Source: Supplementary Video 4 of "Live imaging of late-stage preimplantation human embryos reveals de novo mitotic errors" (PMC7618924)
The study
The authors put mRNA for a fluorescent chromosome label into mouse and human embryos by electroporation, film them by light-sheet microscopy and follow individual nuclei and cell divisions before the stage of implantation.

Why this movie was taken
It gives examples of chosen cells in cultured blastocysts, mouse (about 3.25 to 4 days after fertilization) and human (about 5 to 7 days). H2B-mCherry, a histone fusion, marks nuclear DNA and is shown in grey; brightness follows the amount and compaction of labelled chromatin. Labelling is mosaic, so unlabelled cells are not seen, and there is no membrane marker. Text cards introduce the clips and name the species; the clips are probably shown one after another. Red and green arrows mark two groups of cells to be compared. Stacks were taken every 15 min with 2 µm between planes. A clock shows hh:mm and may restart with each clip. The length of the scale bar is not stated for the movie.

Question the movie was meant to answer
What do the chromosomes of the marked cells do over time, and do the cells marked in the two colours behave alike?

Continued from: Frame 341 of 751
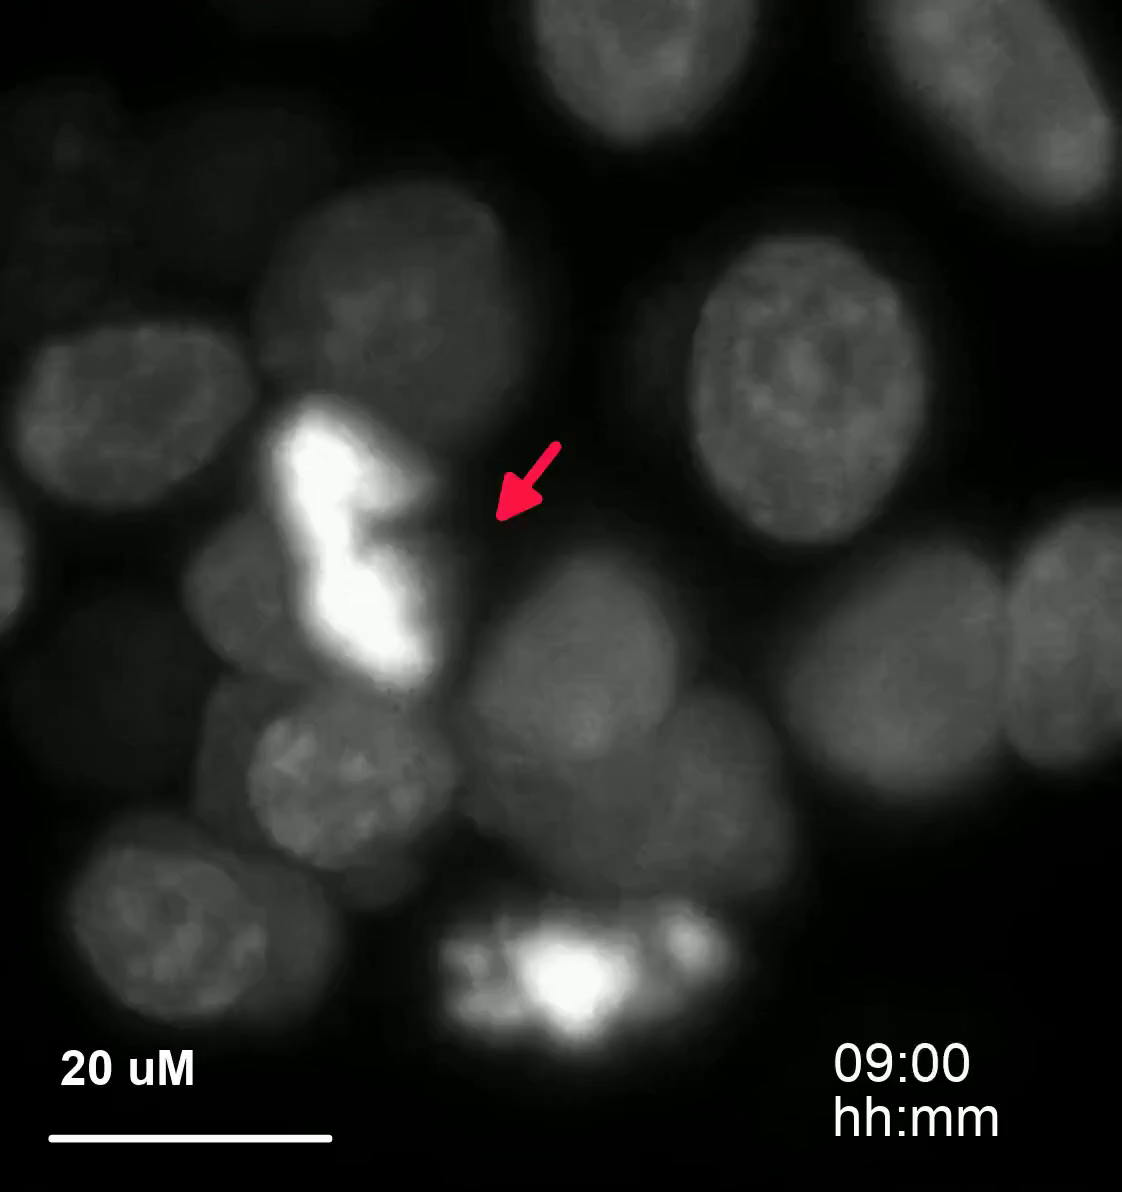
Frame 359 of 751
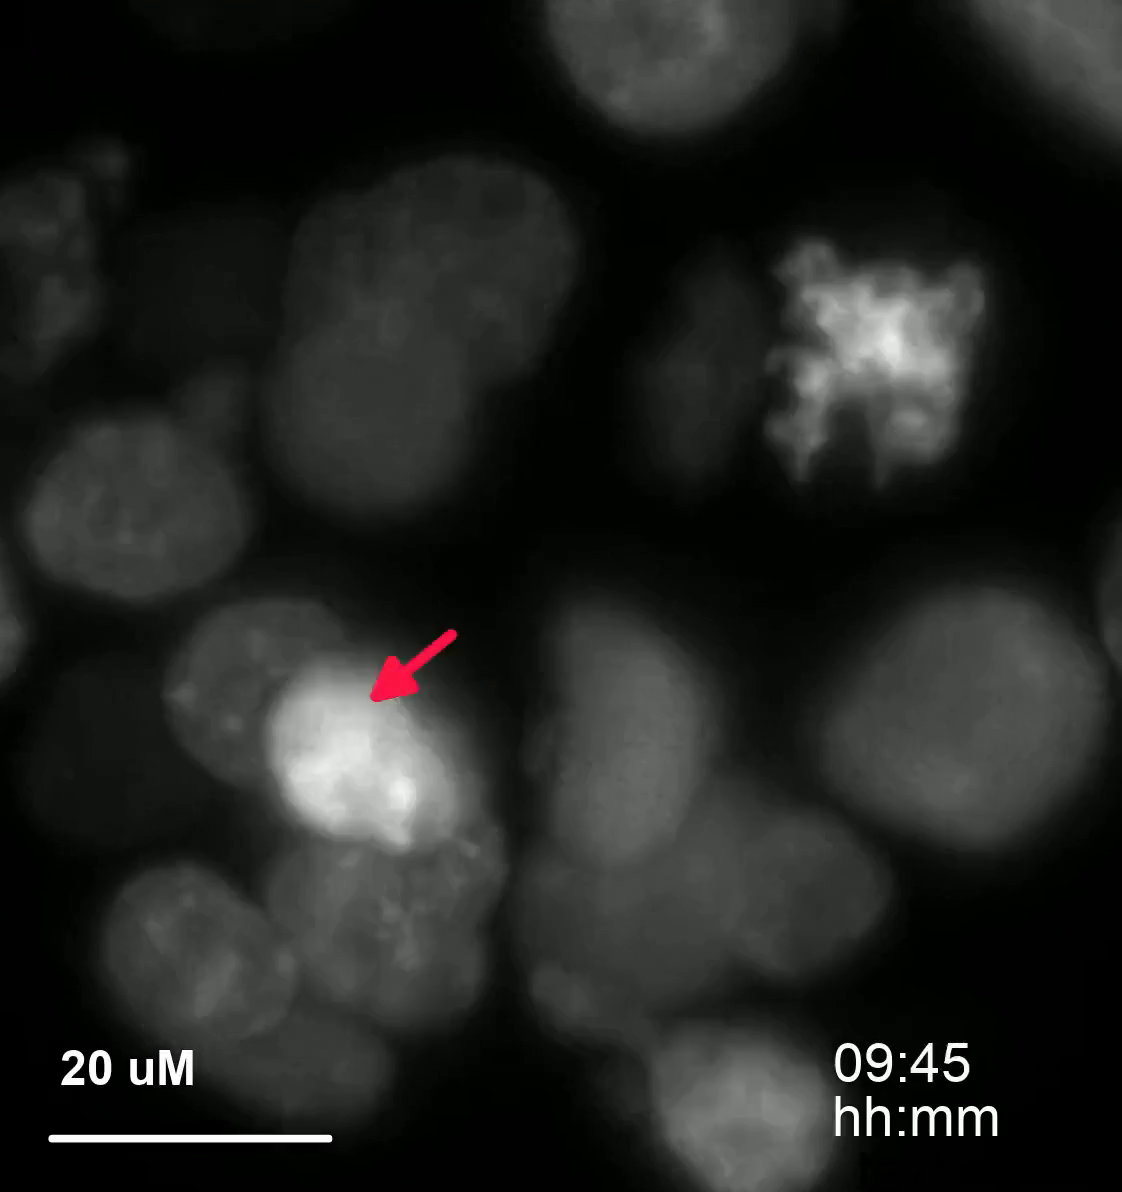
The red-marked cell now appears to leave mitosis without dividing its chromosomes, which is mitotic slippage. Its saturated, notched H2B-mCherry band becomes a paler, lobed mass by about 09:15, then a smoother, rounded nucleus roughly 13 µm across by 09:45, with no second sister set visible. Unlike the brief dimming at 08:00, this change progresses. Cyclin B–Cdk1 activity has probably fallen low enough for chromatin to decondense and a nuclear envelope to re-form around unseparated chromosomes. It would then be about tetraploid, though brightness alone cannot prove that and a second set could lie out of view.

The unmarked cell with the three-part arrangement also leaves mitosis by 09:15, as one rounded, paler nucleus with small, dim bodies beside it, probably micronuclei from stranded chromosomes. That nucleus is only about 9–11 µm across, like a single daughter just after normal division in this embryo. A faulty anaphase with the sister out of view therefore explains it as well as slippage does.

Meanwhile, the smooth oval neighbour turns coarse-textured, then by 09:45 shows ragged, condensed chromosomes with projecting arms. It has entered prometaphase, so mitotic entry still works.

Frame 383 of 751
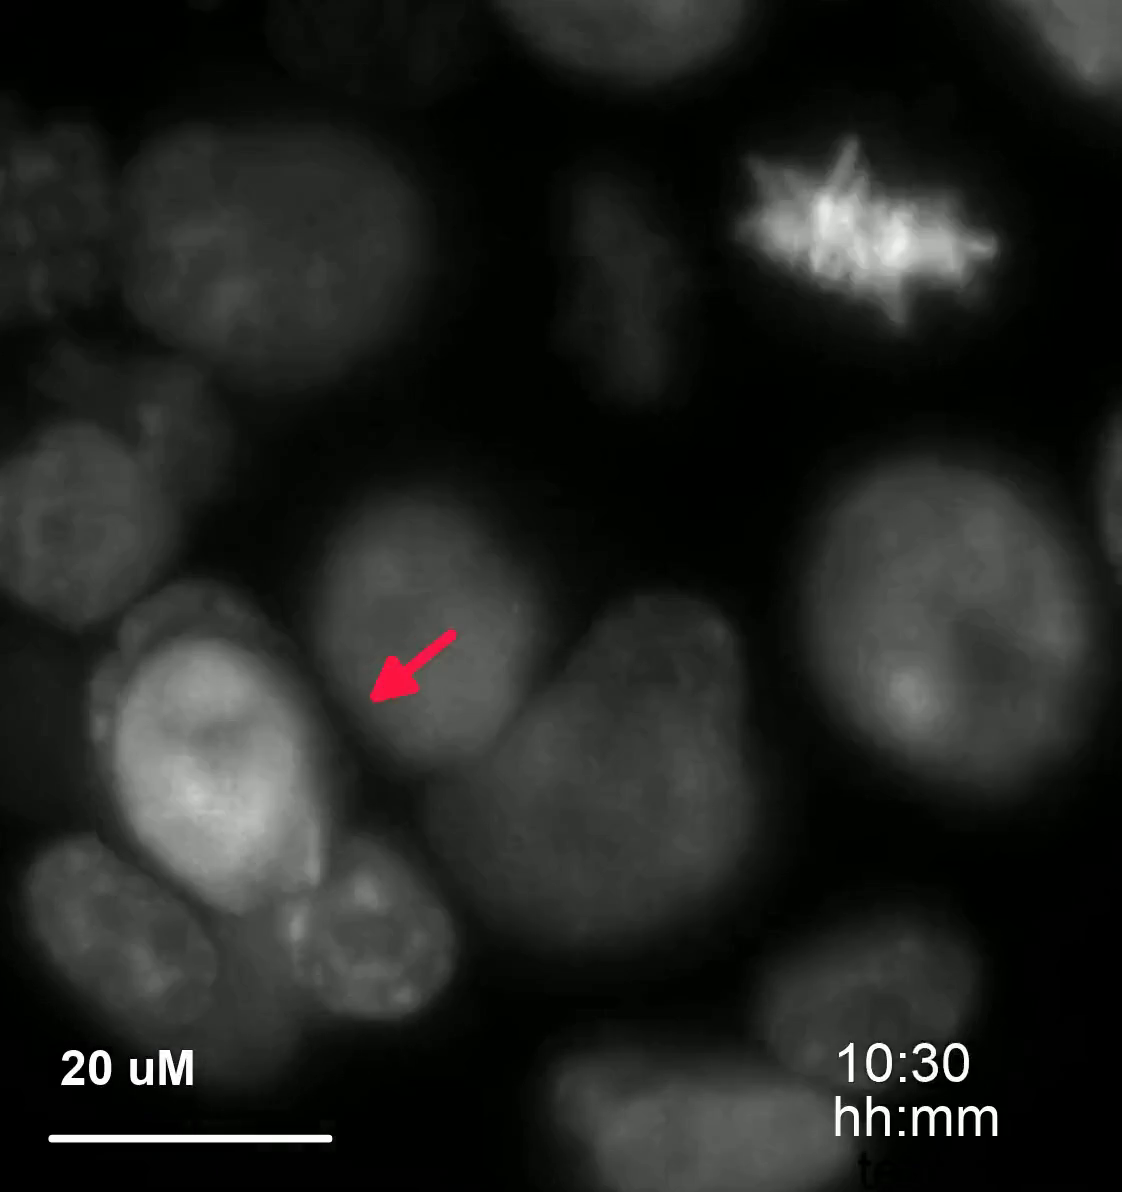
The red-marked cell has now settled into an interphase-like state with one undivided nucleus, which makes the slippage reading much firmer. Its H2B-mCherry chromatin was still lumpy, with a folded lobe at one end, at 10:00. By 10:30 it is smoother, dimmer and oval, having lengthened from about 15 to 20 µm, and no matching sister nucleus has appeared. Nuclear import through a re-formed envelope is probably swelling the nucleus as chromatin decondenses. A darker internal patch from 10:15 could be a nucleolus re-forming. This follows roughly nine hours of mitosis by the clock, though the 30 image steps shown would be about 7.5 h at one stack per 15 min. Either way, cyclin B probably ran down slowly. The small dim bodies at its edge might be micronuclei from stranded chromosomes, but a paler nucleus overlaps there.

The neighbour in prometaphase gathers its spread chromosomes into a band about 17 µm long by 10:30, with some arms still projecting. Congression within 45 min shows that its spindle is capturing and aligning chromosomes, unlike the long disorder of the former rosette cell; anaphase is still to come.

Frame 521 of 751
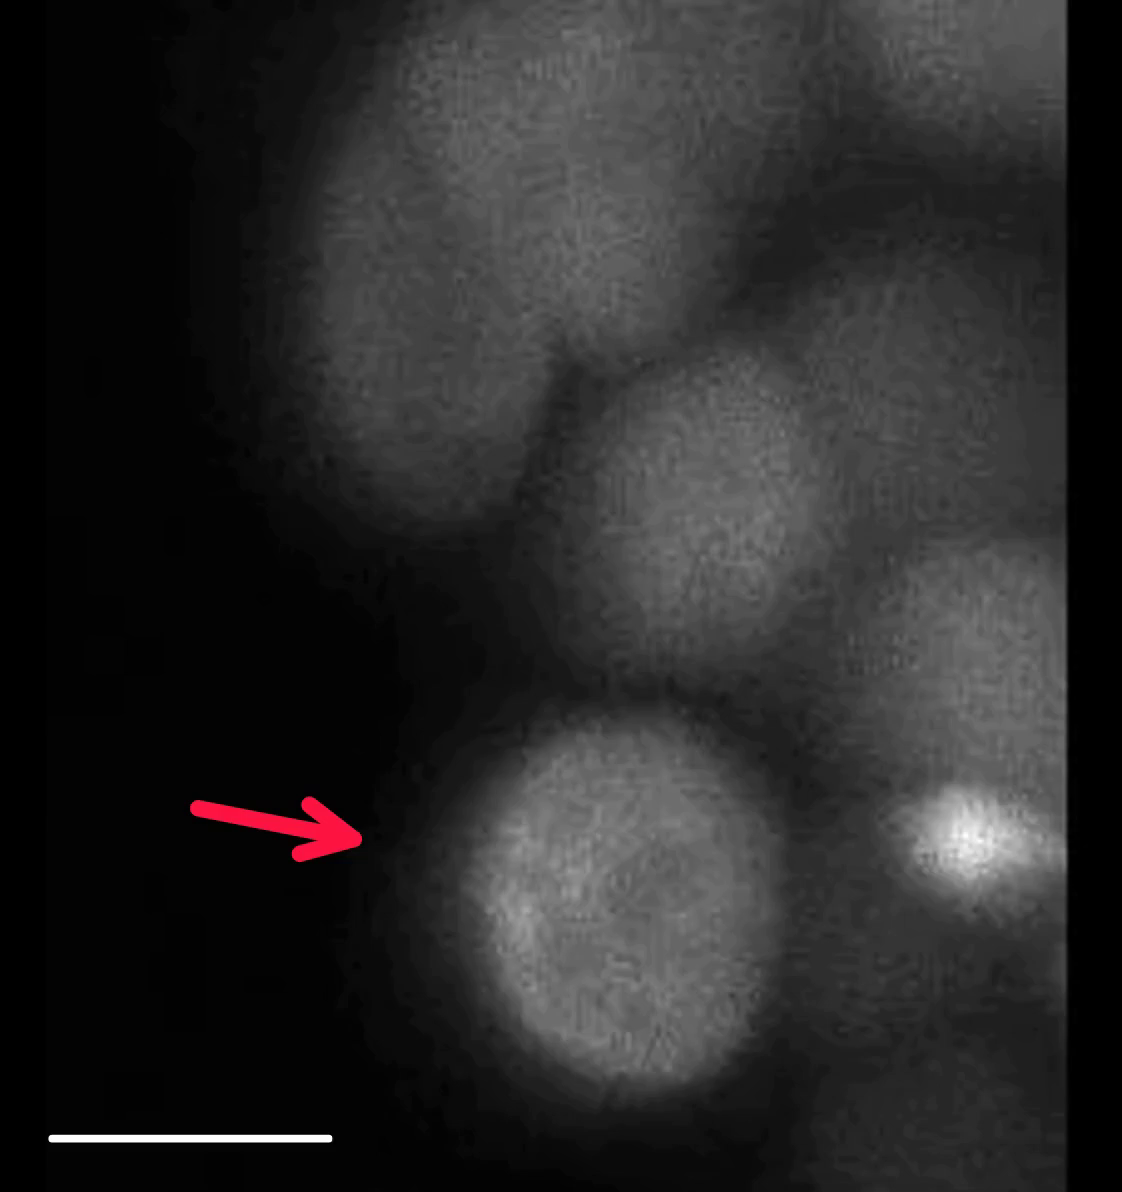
The movie now moves to a human blastocyst, so nothing here continues the mouse cells, and the mouse neighbour's anaphase was never shown. The card names mitotic slippage in human. The red-marked human cell is in interphase, or at most very early prophase: its H2B-mCherry chromatin fills one large, rounded nucleus with a fairly even texture and no separate chromosomes. A faint darker interior patch could be a nucleolus, and the brighter rim could be heterochromatin or an overlapping nucleus.

This is probably the state before mitosis, but a nucleus that had already slipped could look the same. Its size, larger than a nearby round nucleus, does not settle ploidy, because G2 growth, cell type and depth also matter. Slippage would need condensation, then decondensation without separation.

A neighbour holds a small, intensely compacted chromatin body, either a mitotic plate seen edge-on or a pyknotic, dying nucleus. Other labelled nuclei look like interphase.

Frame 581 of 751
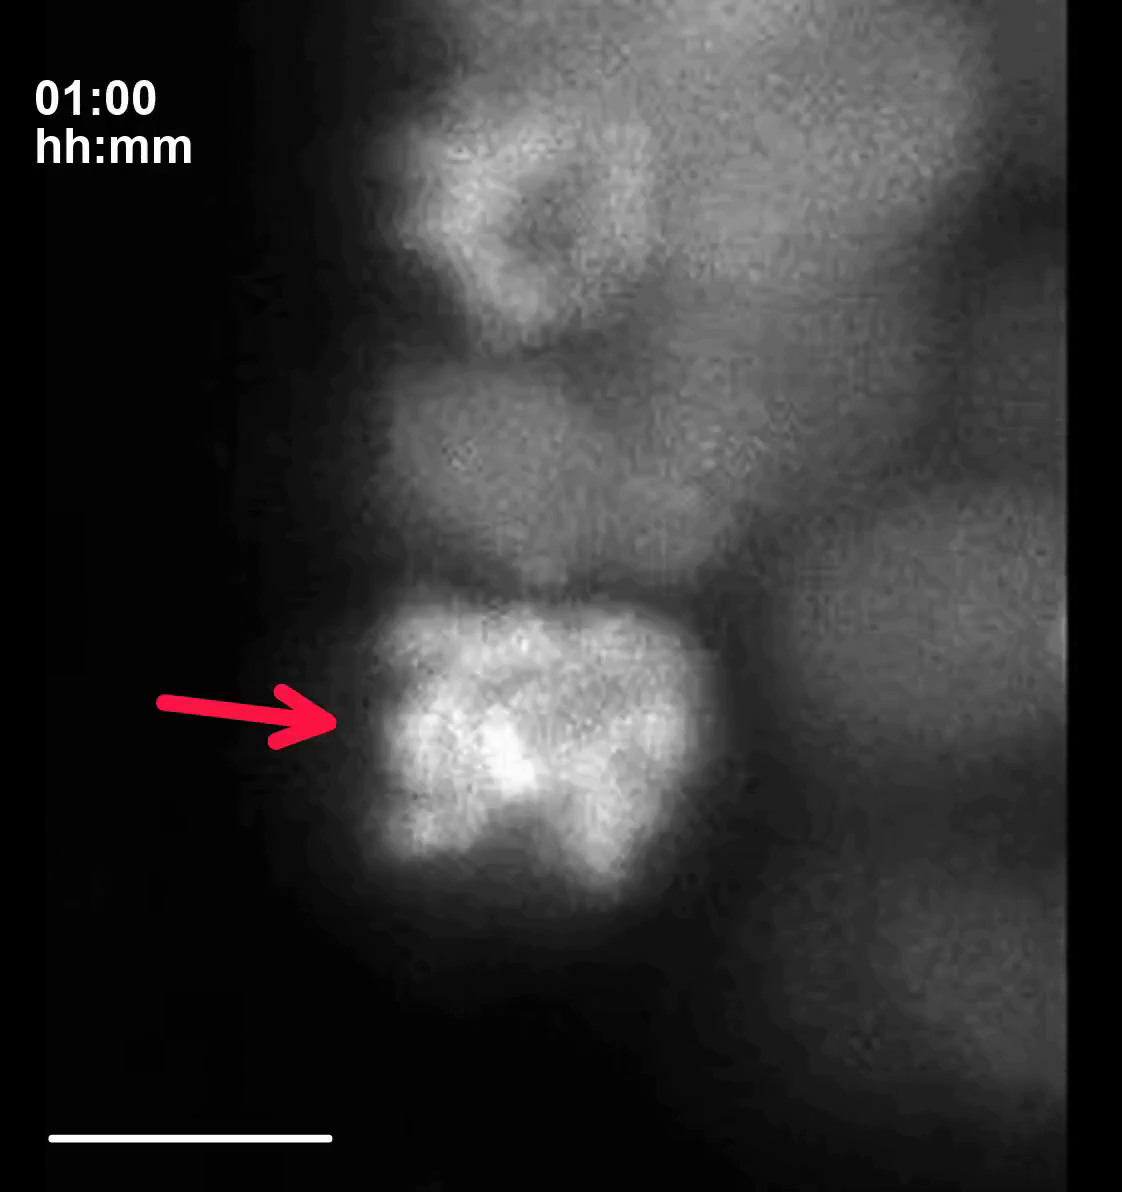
The red-marked human cell has entered mitosis but has not aligned its chromosomes, so the earlier image was probably its pre-mitotic state, not a nucleus that had already slipped. By 00:00, H2B-mCherry chromatin has compacted from a smooth, round nucleus into a brighter, lumpy mass. Cdk1 activity has probably risen enough to condense the chromosomes and break down the envelope, exposing kinetochores to microtubules.

The mass then keeps changing shape: it opens into a hollow ring at 00:30, becomes irregular again, and is broad and deeply notched at 01:00. A ring can form when prometaphase chromosomes gather around a spindle seen end-on, but no stable plate follows. Poor attachment or congression is likely, though rotation could contribute. There is neither anaphase nor lasting decondensation, so slippage has not occurred.

A neighbour shows bright, ring-like chromatin at 01:00, perhaps another prometaphase, although embryo movement may have brought it into view. This clip's scale bar carries no length, unlike the 20 µm bar in the mouse clip, so the human nuclei can be sized only against the bar.

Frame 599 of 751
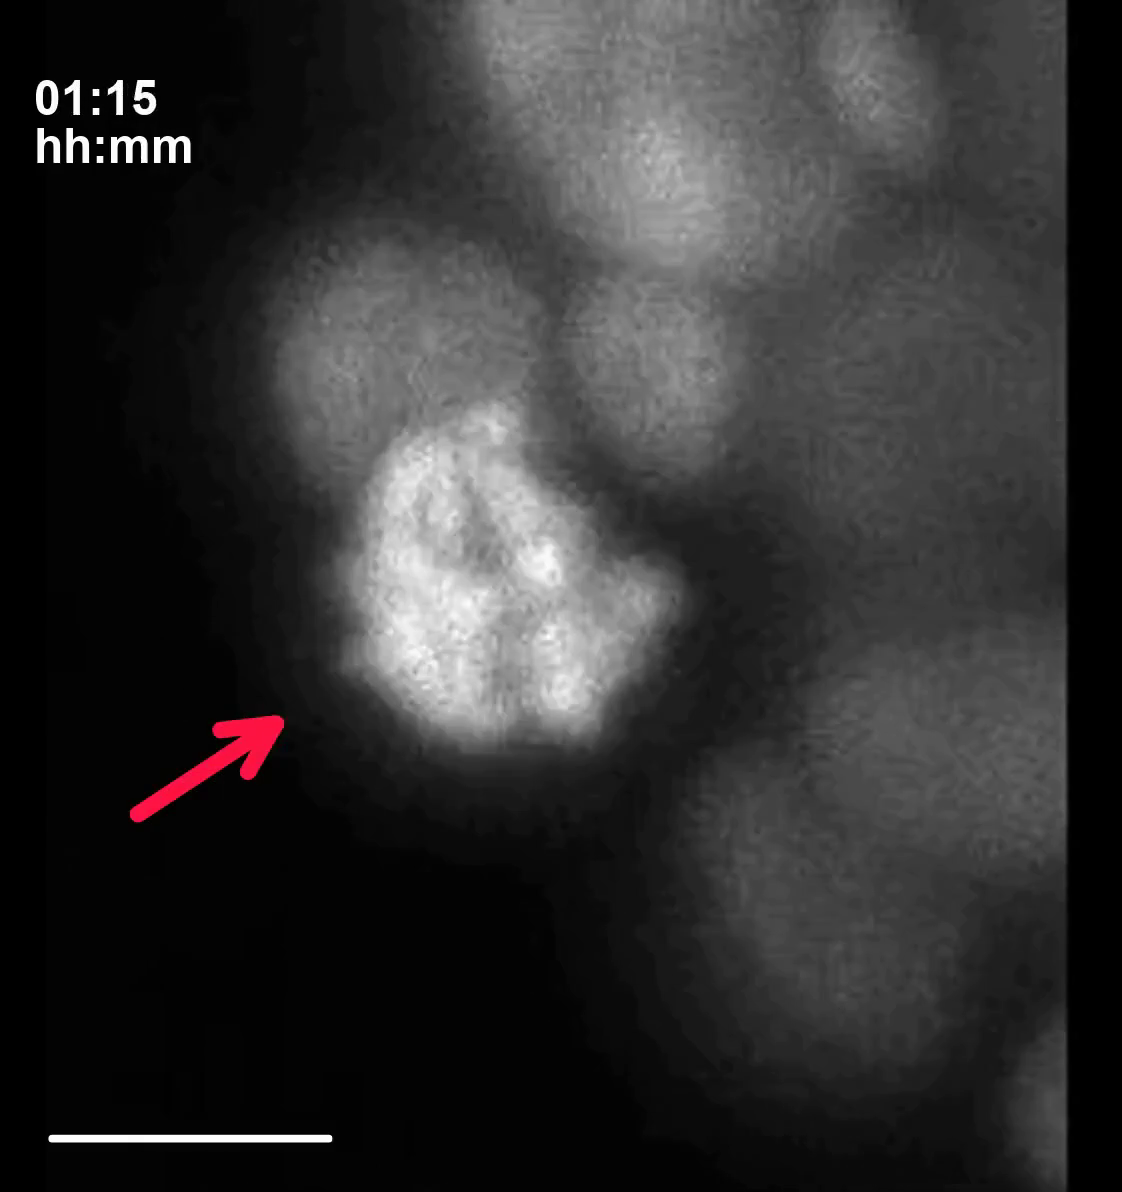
The red-marked human cell is still in mitosis and has not aligned its chromosomes. Its H2B-mCherry chromatin stays bright and condensed but is rearranged again: the notched block becomes a broad dome over loose lumps, then a tapering mass with dark internal clefts and a lobe projecting from one side. The spindle is probably moving chromosomes without holding them in one stable plate, as expected if kinetochore attachments are incomplete or the poles are poorly organised. Embryo rotation could change the apparent shape too. The clefts do not separate two sets, so this is not anaphase, and without decondensation it is not slippage. The clock gives just over an hour, but eight image steps have passed since condensation, about two hours at one stack per 15 min. Mitosis is probably already prolonged, though arrest is not yet shown.

The ring-like neighbour is no longer recognisable, and the nuclei around the marked cell have shifted, with a pale round one now overlapping its edge. Movement or rotation probably carried that neighbour out of view, so its possible prometaphase remains unconfirmed.

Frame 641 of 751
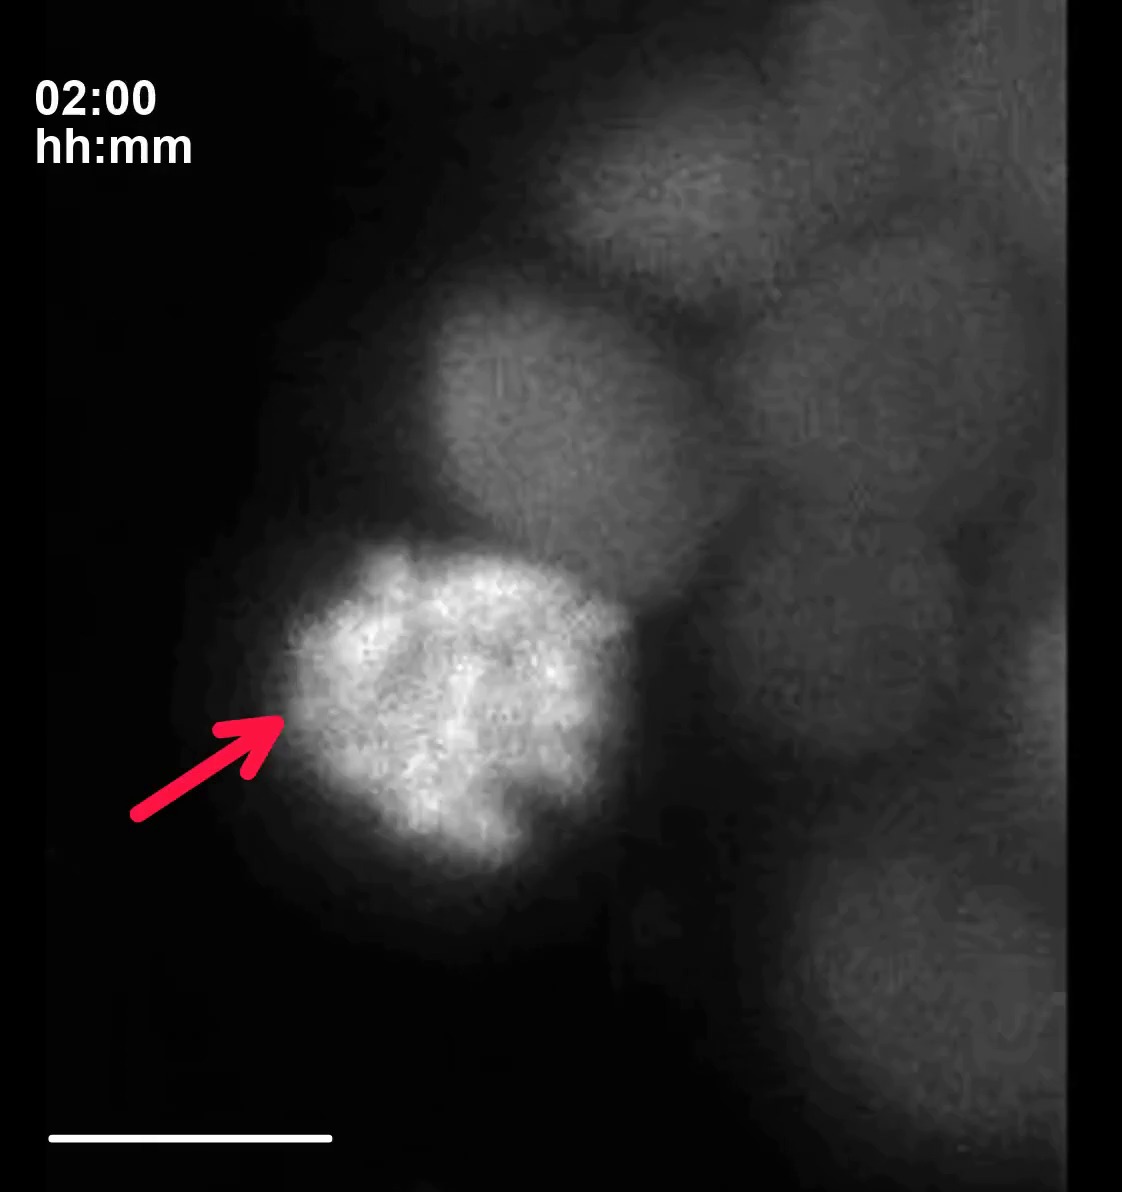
The red-marked human cell is still trapped in a prometaphase-like state, moving its chromosomes without aligning or separating them. Its H2B-mCherry chromatin goes from a blocky mass to one with a deep notch and projecting arms at 01:30. By 01:45 a small cluster sticks out from one side, then a single small body at the edge. Neither lasts, so these chromosomes probably rejoined the mass or moved behind it. Microtubules are probably capturing and releasing kinetochores, or pulling from poorly organised poles. Unlike the mouse cell, this one has shown no lasting plate.

By 02:00 the chromatin is a broad, rounder mass with finer mottling. This could be an end-on view or the first loosening of chromatin, but it remains bright, notched and rough-edged, so slippage is not shown.

An unmarked neighbour may divide: a faint, upright band is followed at 01:45 by two bright, rounded bodies on either side of its place, one at the field edge, and they are pale by 02:00. All are blurred, so nuclei shifting through the focal depth remain possible. Different images share the same clock time, making durations uncertain.

